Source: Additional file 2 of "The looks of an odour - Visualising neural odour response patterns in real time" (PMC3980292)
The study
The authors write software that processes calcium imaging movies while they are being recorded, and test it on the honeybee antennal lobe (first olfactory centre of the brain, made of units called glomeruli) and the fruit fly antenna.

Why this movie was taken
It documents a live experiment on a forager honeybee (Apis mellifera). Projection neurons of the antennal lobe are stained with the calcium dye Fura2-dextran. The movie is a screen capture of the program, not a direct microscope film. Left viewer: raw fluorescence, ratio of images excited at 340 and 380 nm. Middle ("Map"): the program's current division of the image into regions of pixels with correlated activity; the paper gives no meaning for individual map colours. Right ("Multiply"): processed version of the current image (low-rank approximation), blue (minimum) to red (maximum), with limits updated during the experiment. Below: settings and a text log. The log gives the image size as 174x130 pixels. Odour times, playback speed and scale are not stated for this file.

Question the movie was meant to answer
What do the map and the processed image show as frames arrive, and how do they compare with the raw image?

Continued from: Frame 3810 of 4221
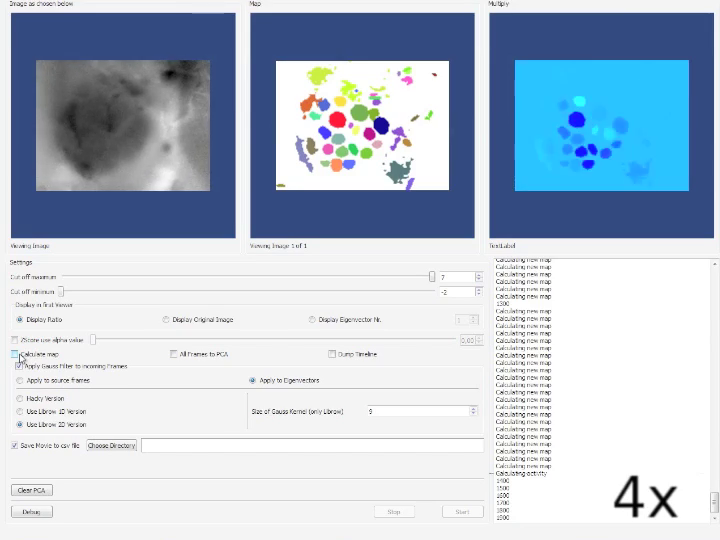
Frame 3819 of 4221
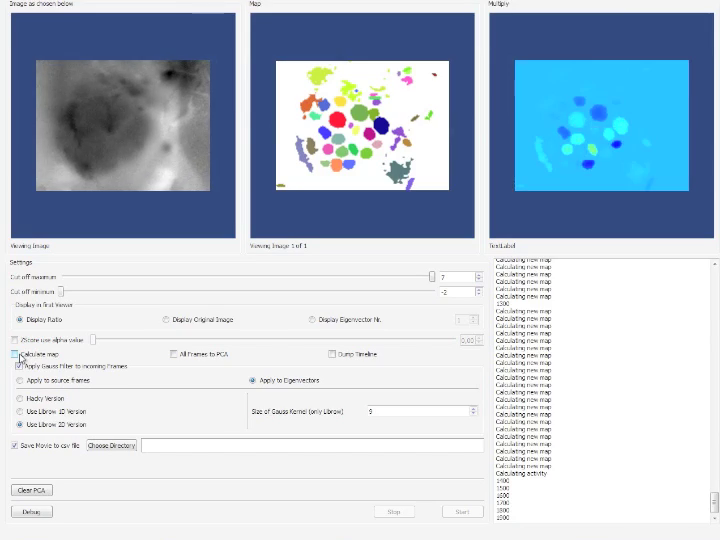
The projection-neuron units swap from mostly lows to a mixed pattern. One small lower-lobe unit goes from among the lowest to the highest, while the large unit across the lobe and the lobe-edge unit rise modestly above the common level. The small unit above the large one drops from high to low, its larger neighbour toward the edge also falls, and the lowest unit stays low. The limits hold at 7 and -2, so rescaling cannot explain these swaps.

The raw ratio makes the same swap: averaged within units, it rises and falls in nearly the same rank order as the processed signals. That makes processing noise unlikely, and opposite changes in neighbouring units rule out a drifting baseline as the whole cause. They fit separate receptor inputs, perhaps with local inhibition, although the flank patch also rises slightly.

The log still ends at 1900, and only a few images pass. The 4x label disappears, probably marking normal-speed playback. Whether this pattern is odour-evoked cannot be told from one brief step.

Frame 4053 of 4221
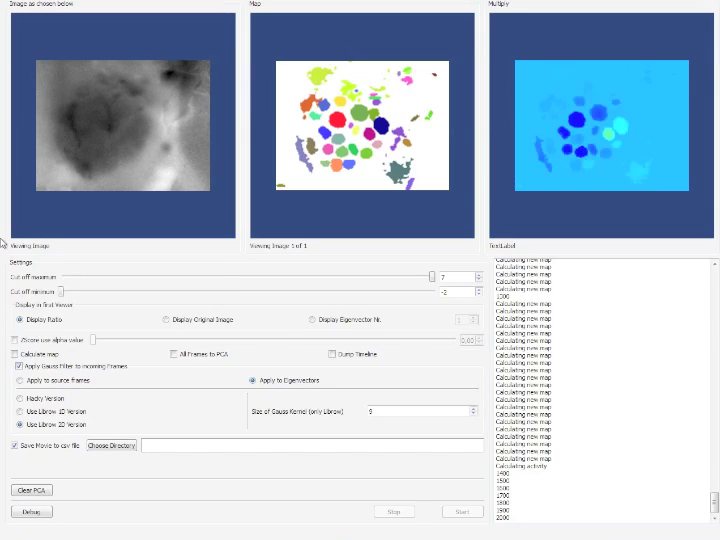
The lobe-edge projection-neuron unit builds to the display maximum, stays high for about six images, then decays. Afterwards it is mostly at or below the common level, with small returns, and lies at the bottom for about six images. Near the end it jumps high again together with its inner neighbour, then drops to slightly above the common level. The limits stay at 7 and -2, and the raw ratio in the unit is high during the main peak and lowest during the long trough, so this is real in the recording. The tissue barely moves, so movement is unlikely.

The large unit across the lobe tends to oppose it: it is high during the trough and at the bottom when the edge unit jumps. The raw ratio broadly follows both, so the opposition is not only a product of the low-rank processing. Local inhibition between glomeruli could give it; inhibitory responses are common in bee projection neurons (PMC11377060). Separate inputs with opposite timing are also possible.

The inner neighbour also peaks alone while the edge unit is low, and lower-lobe units swing independently. A burst followed by suppression could be odour-evoked or spontaneous; without odour times neither can be chosen.

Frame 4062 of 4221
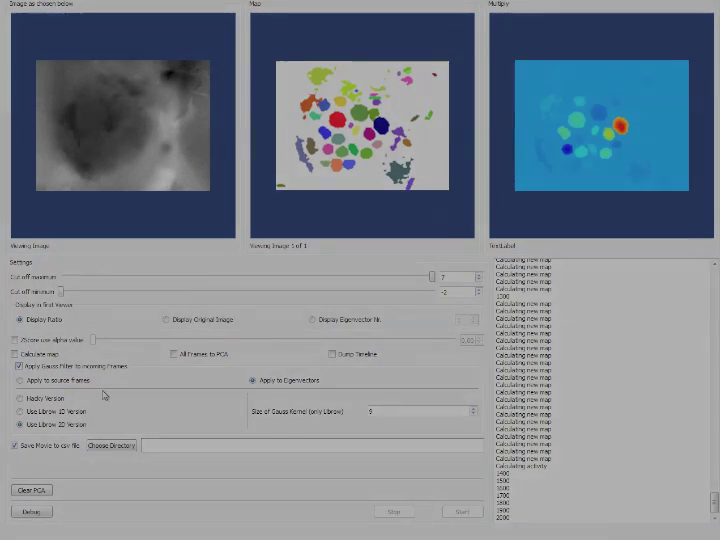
The lobe-edge projection-neuron unit rises again, jumping from slightly above the common level to near the display maximum early in the interval and standing there at the end. Its small inner neighbour drops at first but is also high at the end. At normal playback only one or two images pass, so this is a fast onset. The limits stay at 7 and -2, and the whole window's fade dims every viewer together, so neither can single out this unit.

The raw ratio inside the edge unit also rises relative to the tissue around it, so the change is in the recording. The apparent blurring of the streaks comes with the fade and gives no evidence of movement.

The large unit across the lobe is still low when the edge unit first peaks, but ends modestly above the common level while the edge unit is high. That weakens mutual inhibition between these two. Two lower-lobe units rise briefly and fall back, and another returns to the common level before dropping to the bottom, so the units still change separately, as separate receptor inputs would allow.

A strong, selective rise like this could be an odour response or a spontaneous burst. The fade probably ends the sequence, leaving its duration unknown.

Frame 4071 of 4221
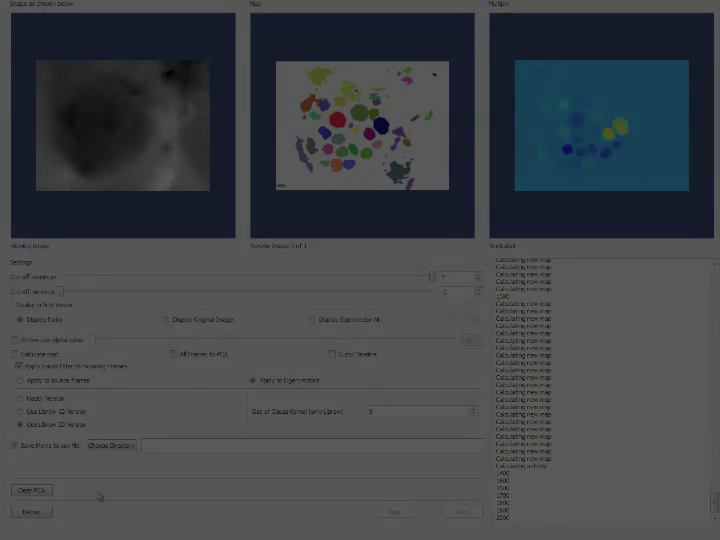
The lobe-edge projection-neuron unit falls from near the display maximum to moderately high, while its small inner neighbour stays high, so these two now lead the lobe. Most other units drop: the large unit across the lobe and several lower-lobe units go from slightly above the common level to below it, and the unit that was lowest stays low. The limits remain 7 and -2, and dimming alone would not reverse a unit's position relative to the common level.

The raw ratio at the edge unit still stands above the tissue around it, although the fade leaves too few grey levels to measure its decline. The edge unit's fall could be calcium clearing after a burst. The wider drop could reflect local inhibition around an active pair, but a baseline shift shared by lobe units would also fit, as the edge unit falls too. The ragged patches outside the lobe do not clearly fall with them, which argues against a whole-field light change.

The picture goes dark before the pair returns to the common level, so odour-evoked and spontaneous activity still cannot be separated.

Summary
In the honeybee antennal lobe, projection-neuron dendrites sharing a glomerulus receive common receptor input, while local neurons shape activity between glomeruli (known from other work). Fura2 reports their calcium as a ratio. Frames 192–939 show empty viewers and a title, so they give no neural baseline. The presumed lobe appears by frame 1020 as a low-ratio area. Its first correlation map (1038) is irregular; by 1533 compact units fill the lobe, and they keep recurring through 2505, shifting with a slow tissue drift of about two image pixels over the mapping stage. From 2550 the program displays their activity. Early shared elevation fades by 2991 as the readout settles. Units then fire in brief, separate peaks. The lobe-edge unit is the most prominent: it comes near or reaches the display maximum once before 3486, again before 3810, for about six images before 4053, and again from 4053 to 4071, often with its inner neighbour. Changing playback speed (normal, 4x, 20x) and missing odour times prevent calling these odour responses; spontaneous bursts fit as well.

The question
The movie answers most of it. As images accumulate, the Map changes from irregular patches (1038) to compact, recurring units consistent with glomeruli (1533–2505), though ragged patches outside the lobe persist. The processed image makes each unit's changes visible (2991–4071). The raw image shows the lobe and streaks, and no change stands out by eye, yet averaged within units it carries the same changes: most lobe units' raw ratio follows their own processed signal (median rank correlation about 0.6 from 3000 to 4053) and not that of other units. At the edge unit it brightens as a filled, round area, as calcium would. The processing therefore amplifies and cleans signals that are present. The early display (2550–2991) is an exception, with no raw match. Since both views come from the same images, this does not prove which glomeruli they are, and odour responses are not established.

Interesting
1. The edge unit and its inner neighbour tend to rise and fall together (rank correlation 0.44 from 3000 to 4053), yet the neighbour also peaks alone before 3810 and before 4053. They could be adjacent glomeruli with overlapping but separate inputs; scattered light between neighbours could add to the shared part. Fairly sure of the pattern; unsure why. Test with repeated timed odours and air controls, matching units to an anatomical atlas.

2. The edge unit and the large unit across the lobe tend to oppose each other, most clearly between 3819 and 4053 (rank correlation about -0.5), and the raw ratio broadly shows it too. Lateral inhibition could cause this, but the opposition is weak earlier and breaks at 4062. Low to moderate confidence. Test in unfiltered traces, before and after blocking GABA receptors with picrotoxin.

3. Patches recur outside the presumed lobe. The tissue drifts slowly during mapping but moves by less than half an image pixel afterwards, so movement could shape those patches but does not explain the lobe peaks. The patch by the dark spot follows tissue edges; the flank patch belongs to a broad band and may be light change or stained tissue. Moderate confidence. Test with image registration before mapping, near-isosbestic 360 nm excitation and later confocal anatomy.

